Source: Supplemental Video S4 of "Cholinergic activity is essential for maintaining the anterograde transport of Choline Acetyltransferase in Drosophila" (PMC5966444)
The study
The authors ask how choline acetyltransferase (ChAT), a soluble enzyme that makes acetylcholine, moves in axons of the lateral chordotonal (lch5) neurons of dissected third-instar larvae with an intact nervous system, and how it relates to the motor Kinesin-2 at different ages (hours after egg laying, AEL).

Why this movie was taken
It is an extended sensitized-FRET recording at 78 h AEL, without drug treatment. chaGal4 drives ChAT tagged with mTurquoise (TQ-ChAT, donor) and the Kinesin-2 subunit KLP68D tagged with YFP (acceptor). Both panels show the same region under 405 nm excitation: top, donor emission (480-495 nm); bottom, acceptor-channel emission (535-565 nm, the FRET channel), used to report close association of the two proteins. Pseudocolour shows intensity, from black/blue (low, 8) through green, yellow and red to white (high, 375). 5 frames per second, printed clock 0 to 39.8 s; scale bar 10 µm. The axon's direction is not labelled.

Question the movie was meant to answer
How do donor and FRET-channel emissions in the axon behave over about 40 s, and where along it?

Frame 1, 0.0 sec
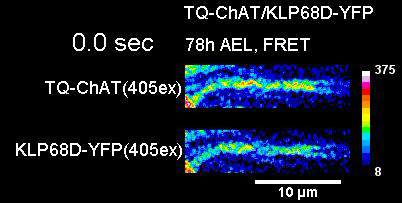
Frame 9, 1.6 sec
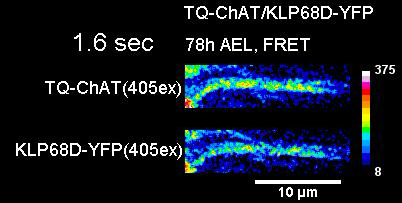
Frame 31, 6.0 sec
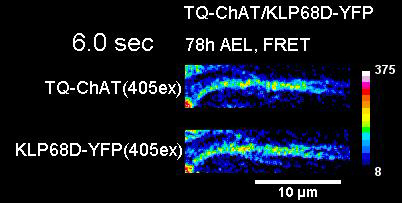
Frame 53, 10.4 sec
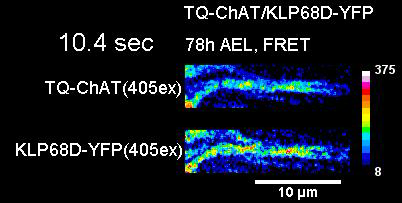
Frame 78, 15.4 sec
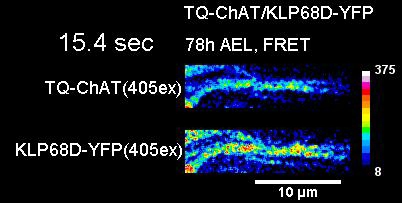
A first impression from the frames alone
Donor loss and FRET-channel gain run one after the other, changing over at about 8-10 s. Frames show TQ-ChAT emission falling most steeply in the first 10 s while the FRET channel stays about flat. The donor then nearly levels, and the FRET channel climbs almost steadily to about twice its start. Known FRET behaviour: new donor-acceptor pairing should dim the donor and brighten the acceptor at the same time and place. Falling bleed-through cannot produce the later gain. Inference: two processes are at work, probably donor bleaching or darkening, then a rise in acceptor emission (YFP returning from a dark state under 405 nm, or a yellow-emitting photoproduct). True association that lags illumination, for example light- or stress-induced motor recruitment, is less likely but would be new. The changeover in both channels at about the same time is unexplained by the background.

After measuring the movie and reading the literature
FRET-channel rise looks like rising detector gain
In this one axon movie the donor dims in two phases while the FRET channel brightens, but that channel also gets relatively noisier in all 12 areas tested, which fits rising amplification of a fading signal better than new binding of enzyme to motor.

The first reader saw the donor (TQ-ChAT) fall early and the FRET channel climb later, and proposed a handover at 8-10 s between two processes. What cannot be tested comes first: there are no raw counts, gain records or YFP-only and donor-only axons, and this is one movie. The cause below is inferred; the noise is measured.

The shapes are there. Axon donor goes 176, 147, 119 at the start, 8-10 s and end; the FRET channel goes 154, 167, 284. The donor's fast-then-slow loss is close to a smooth decay and resembles reversible photoswitching described for mTurquoise and GFP. A common switch is not secure. The arch end, named as clearest, has a straight FRET rise; other sites break between about 4 and 8 s. Subtracting assumed donor bleed-through removes the whole-axon break in one decoding and leaves it narrowly in another. Tissue and dim background brighten too.

The decisive test was noise. A region sending more photons should become relatively smoother. In the paper's FRAP movies, where signal truly returns, squared relative noise fell to 0.29-0.53 of its start in 12 of 12 panels while variance/mean stayed near level. The FRET channel did the opposite in 12 of 12 tiles: variance/mean rose 4.0-5.8-fold, always more than the mean, and squared relative noise rose 1.2-2.8-fold. The donor panel, in the same colours, showed no variance/mean rise in any tile. The FRET ramp is linear from the start (R2 0.97). Simulation reproduces it with rising gain and falling photons, not with more photons. After binning, the estimated photon number falls less or stays flat, so I claim only that nothing supports a 2.6-fold rise in light.

My reading is that amplification of the FRET channel rose, in detector or processing, over a fading or flat signal. Flat-then-rising follows without a second timed process. Counting against a complete account, donor times a linear gain beats a line in only 3 of 6 regions. YFP photoactivation fits the noise poorly but survives if blinking is strong, which I did not simulate.

The paper reports decline and rise, calls them concomitant and proportional, and reads them as growing association. Its Fig. S4 legend gives N>=8; the drawing would not open. My result covers only this recording, not those others or the static comparison in Fig. 3D. Raw counts and the gain setting would settle it.

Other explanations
1. Acceptor photophysics (YFP leaving a dark state, or a yellow photoproduct, under 405 nm), about 14%. For: 405 nm throughout; 514 nm imaging could have darkened YFP; would recur in many recordings. Against: more photons should lower relative noise; it rose in 12 of 12 tiles. Strong blinking could add noise; I did not simulate it. It would have to more than double variance even after binning, with no frame-to-frame correlation.

2. Growing ChAT-Kinesin-2 association (paper's reading), about 5%. For: donor down, FRET channel up, reported N>=8. Against: same noise test; tissue and background brighten too; donor nearly level while the FRET channel climbs fastest.

3. Donor bleed-through alone: excluded as source of the rise since donor falls, but can flatten the early trace.

4. Focus or drift: 0.7 px in both panels; cannot drive the channels apart, though it may explain 2 of 12 odd donor tiles.

5. Display or codec: would affect both panels; donor noise is stable at matched brightness.

6. Biological delay of 8-10 s: no robust common break to explain. Rivals 3-6 together about 3%.

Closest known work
Nearest: PMC5966444 (source, opened): same movie, same two trends, read as association. Left as new: the noise test, and that the traces are not mirror images.
PMC4169462 (passages): GFP photoswitching gives fast-then-slow decay, citing Sinnecker 2005 for CFP/YFP. Same shape as the donor; no FRET ramp.
PMC3066204 (passages): reversible photoswitching of mTurquoise and Cerulean, about half of their light-induced loss. Same donor family; other illumination.
PMC3072413 (passages): cyan proteins brighten after YFP-wavelength light and mislead FRET. Opposite channel.
PMC3810607 (passages): sensitized emission needs bleed-through and direct-excitation correction.
PMC6338835 (passages): photoswitching donor for FRET; different proteins.
Searches 14-16, 22, 23, 25, 26 and 30 gave no report of a gain ramp in a FRET channel in this system.

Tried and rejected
- Common 8-10 s breakpoint: none at arch end, 4-8 s elsewhere; weakened by a bleed-through term, though one decoding keeps it narrowly.
- Single-exponential donor: rejected (BIC 649 vs 600).
- Donor x linear gain as a complete model: better than a line in 3 of 6 regions only.
- First simulation was too noisy (0.7-1.1 vs 0.23 measured); redone smoother, only roughly matched.
- Noise from colour map or codec: donor stable at matched brightness.
- Noise from less spatial smoothing: neighbour correlation falls only 0.56 to 0.48; the rise survives 4x4 binning.
- Drift: 0.7 px, both panels.
- Not run: blinking simulation; any dark-interval or dose test (no such data).

